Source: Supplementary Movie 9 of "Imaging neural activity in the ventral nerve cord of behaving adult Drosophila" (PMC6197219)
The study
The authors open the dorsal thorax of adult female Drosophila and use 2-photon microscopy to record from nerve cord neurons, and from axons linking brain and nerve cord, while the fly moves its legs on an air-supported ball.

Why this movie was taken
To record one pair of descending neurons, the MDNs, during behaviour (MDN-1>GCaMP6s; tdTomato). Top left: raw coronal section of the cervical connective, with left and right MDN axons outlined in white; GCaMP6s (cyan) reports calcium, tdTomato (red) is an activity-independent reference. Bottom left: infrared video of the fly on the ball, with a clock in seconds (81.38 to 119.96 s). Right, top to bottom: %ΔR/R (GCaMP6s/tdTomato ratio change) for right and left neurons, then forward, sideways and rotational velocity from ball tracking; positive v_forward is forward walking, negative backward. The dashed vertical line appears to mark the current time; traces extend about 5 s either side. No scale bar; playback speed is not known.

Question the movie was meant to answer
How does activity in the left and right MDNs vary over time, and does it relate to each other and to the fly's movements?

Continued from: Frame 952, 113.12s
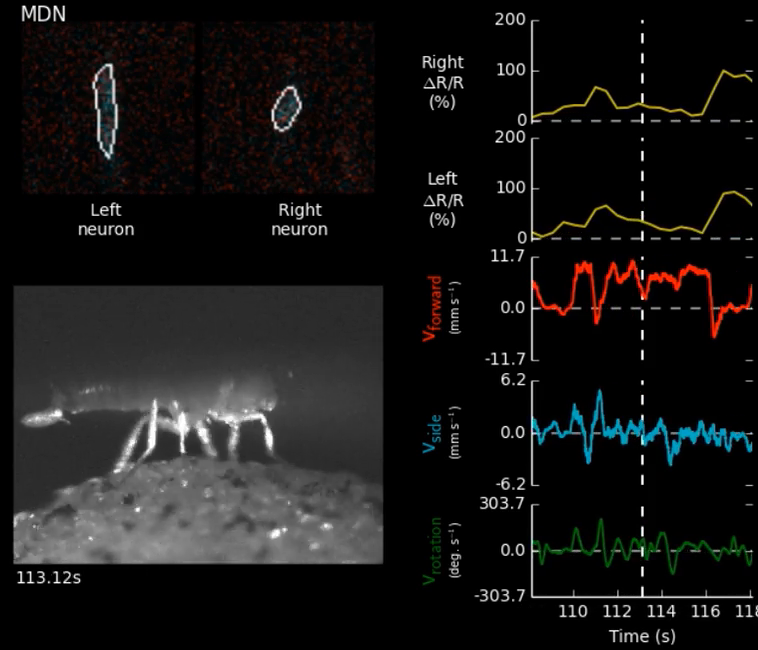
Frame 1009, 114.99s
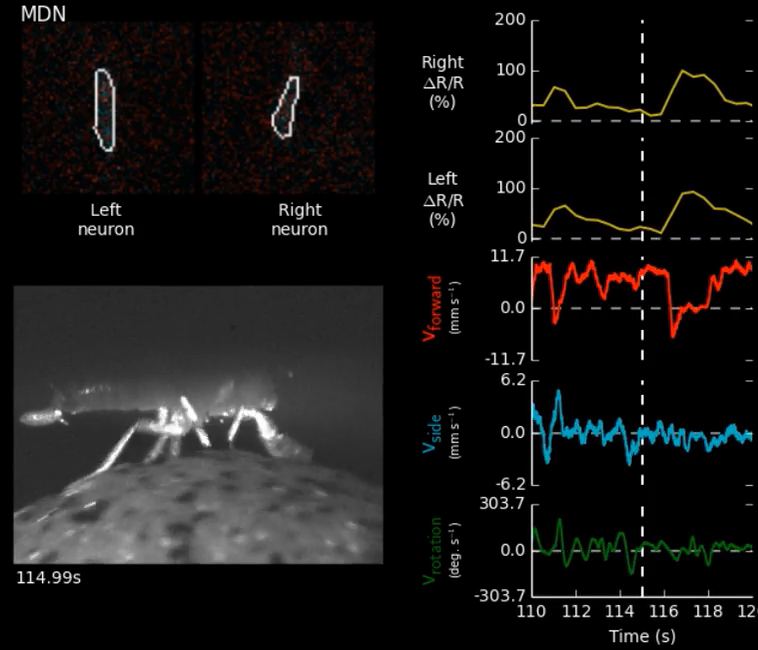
The MDN pair drifts back towards quiet, and the braking that was under way in the last note turns out not to be a reversal. Forward velocity bottoms at about 2 mm/s near 113.2 s, then recovers to 6 to 7 mm/s by about 113.5 s. Meanwhile right ΔR/R slips from about 33% to 19% and left from about 35% to 16% by 114.4 s. The slowing therefore leaves no delayed calcium rise, which makes the small right bump beforehand more likely noise than recruitment.

The fly then swings through opposite turns of about 120 and 150°/s, sidesteps at nearly 4 mm/s near 114.4 s and slows to about 4 mm/s. Left then rises only to about 23% and right to about 22%, too little to separate weak firing from measurement noise.

Now the fly strides forward at about 8 mm/s. In the traces ahead, both ratios are near 12% about half a second before the 116.4 s reversal, so its large rise should reflect new firing. They then stay high while the fly stands nearly still.

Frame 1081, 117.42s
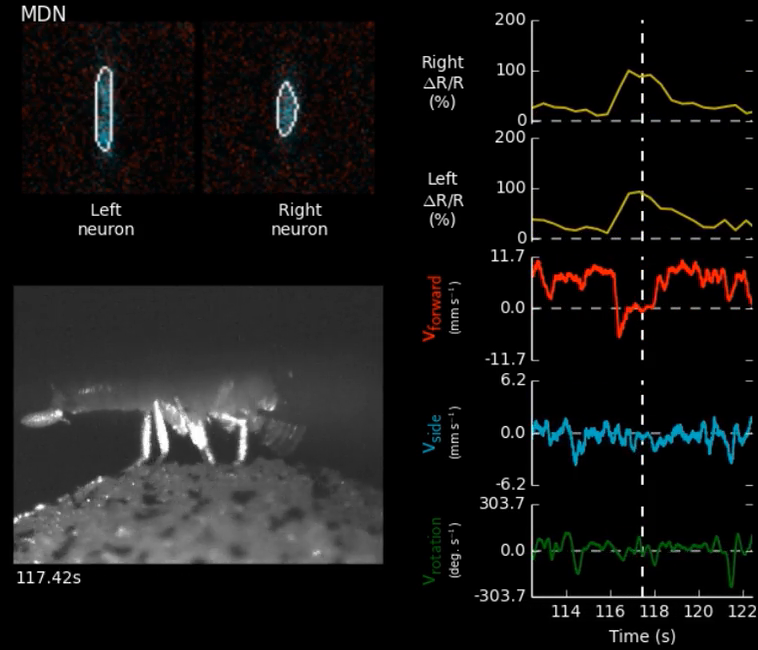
The MDN pair gives its strongest paired response, from near-baseline calcium, as the fly makes its fastest reversal. Right and left ΔR/R are both near 12–14% at 115.85 s, and the axons still look dim as braking begins just before 116.2 s. The fly reaches about −6.5 mm/s near 116.4 s. GCaMP6s has already brightened in both axons in the image at about 116.45 s, and the ratios reach about 100% and 90% near 116.85 s. Sideways movement and rotation stay small throughout, so a turn is not needed to recruit the pair.

The fly stops backing up by about 117 s and stands with most legs planted while a front leg sweeps off the ball. Right remains near 90% and left edges up to about 93%. This hold is no longer than after the 84.4 and 91.7 s reversals, when both cells still kept more than 90% of their peak 0.4 s after backing ended although the fly was already walking forward. Slow calcium clearance can therefore explain it. Continued firing while standing, to hold back walking or keep the legs ready to reverse, remains possible but is not shown.

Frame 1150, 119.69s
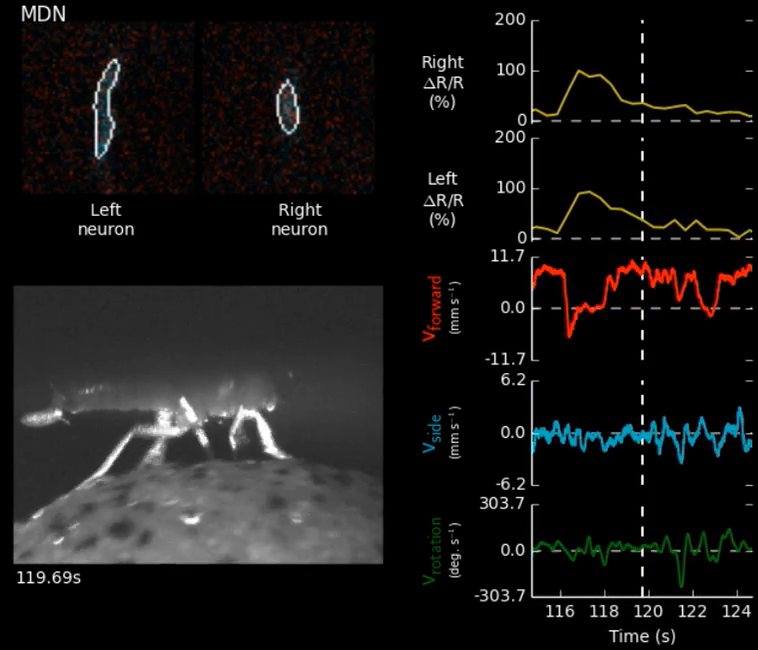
MDN calcium stays high through most of the standing pause, then drains as the fly walks forward. Right ΔR/R is still about 90% near 117.8 s; left has already begun falling, from about 93% to 82%. Both thus keep roughly nine-tenths of their peak 0.8 s after backing ended. They kept almost as much after the 84.4 and 97.5 s reversals, and the fly was walking forward by then in the first of these. The long tail therefore need not mean that firing lasted through the stop.

The fly steps off near 118.05 s and reaches 8 to 10 mm/s, while the ratios drain to about 35% and 37% and GCaMP6s fades in both axons. Right halves in about 1 s and left in about 2 s, with a brief left plateau near 60%; changing axon outlines may contribute to this mismatch. As the fly walks, a front leg swings forward off the ball about every 0.2 s without renewing the rise, so a forward leg reach alone does not drive the signal. Fast forward stepping thus resumes while calcium is still high, which fits a signal that outlasts the MDN spiking behind it.

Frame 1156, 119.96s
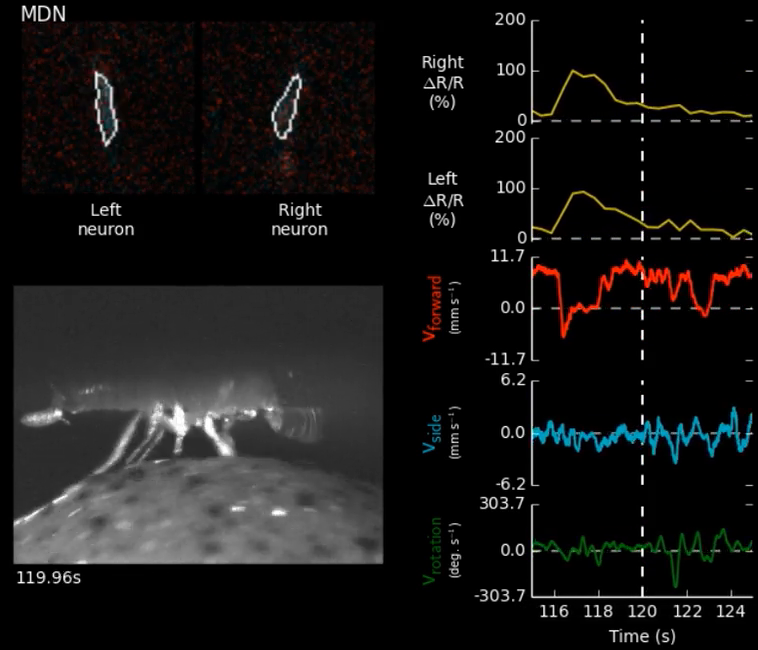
The MDN pair is still winding down while the fly strides forward, showing again that fast forward walking does not need strong activity in these neurons. Right ΔR/R slips from about 35% to 32% and left from about 37% to 31%, with GCaMP6s faint in both axons. This gradual loss fits continuing calcium clearance.

Forward speed holds near 8 to 10 mm/s, and leg posture recurs after 0.2 s, so nerve cord circuits are driving rhythmic stepping. A front leg reaches forward off the ball at the same phase each time, as in an ordinary swing.

The remaining stretch of trace adds a caution. A turn above 200°/s near 121.5 s brings only small, uneven bumps, and gentle backing of about −1.6 mm/s near 122.8 s brings no paired rise, so I should be less confident that gentle backing recruits the pair, as suggested at 109.5 s. Across the movie, the two MDNs rise together strongly at six vigorous reversals. That pattern fits shared input or coupling and a role in backward walking, but whether their firing starts each reversal remains unresolved.

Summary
The MDNs are a small set of descending neurons, four per fly in other work (PMC13001486), whose axons run through the cervical connective to nerve cord leg circuits; activating them drives backward walking, and silenced flies cannot back away from an obstacle (PMC7710706). Here GCaMP6s, corrected by tdTomato, reports calcium that should rise with spiking in the left and right axons. The pair was mostly quiet while the fly walked forward at about 6 to 10 mm/s. Both sides rose together around six vigorous reversals, near 84.4, 91.7, 97.5, 103.9, 111.0 and 116.4 s, then calcium drained over a few seconds as forward walking resumed. The strongest response, about 100% right and 93% left, accompanied the fastest and longest backing (about −6.5 mm/s). Near-stops at 89.5, 90.6 and 96.3 s, and turns at 88 and 95.2 s, brought little or no rise. Probably shared input, the gap-junction coupling reported among MDNs (PMC13001486), or both recruit the two sides for backing, while other circuits handle braking, turning and forward stepping.

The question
The movie answers partly. It clearly shows the left and right MDNs rising and falling together (correlation about 0.94), with unequal peaks, and strong paired rises accompanying vigorous reversals rather than forward walking. The frames at 91.79 and 104.06 s show this directly. Gentle backing is inconsistent: modest paired rises near 109.5 s, but none near 122.8 s in the final frame's traces. At the 91.7, 97.5, 103.9 and 111.0 s reversals, right ΔR/R was already near its peak in the sample within about 0.1 s of the switch from forward to backward motion. Because GCaMP6s takes time to rise, firing probably began during braking, but samples half a second apart leave the exact order open, and correlation in one fly cannot show cause.

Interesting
First, response size appeared to grade with backing, differently on each side. Left peaks ranked closely with peak backing speed, from about 56% at 3 mm/s to 93% in the fastest reversal. Right peaks did not (87% in the slower 84.4 s reversal, 60% in the faster one at 103.9 s) but were largest in the two reversals that covered most ground. MDNs may therefore influence the vigour or length of backing as well as permitting it. Confidence is low to moderate with six events; graded one-sided and two-sided optogenetic activation could test it.

Second, the left cell showed small rises unmatched by the right near 89.7, 96.4 and 100.85 s, around near-stops, and near 122.1 s, largely before the fly slowed. At 100.85 s the left axon's GCaMP6s itself brightened; at 96.4 s it did not. This could be weak one-sided recruitment around braking. Confidence is low, since other near-stops (90.6 and 108.8 s) lacked it and axon outlines change. Faster imaging aligned to many slowing events, with a calcium-insensitive control, would test it.

Third, both ratios stayed near 90% for most of a second after backing ended at 117 s, while the fly stood. That hold is no longer than after other reversals, when the fly was already walking forward, so it is probably mostly slow calcium clearance. MDNs could still help halt forward walking: larval MDNs activate Pair1 neurons, which also arrest forward walking in adults (PMC8298091). Confidence that firing continued here is low. Electrical recording, and silencing MDNs during pauses, would test this.

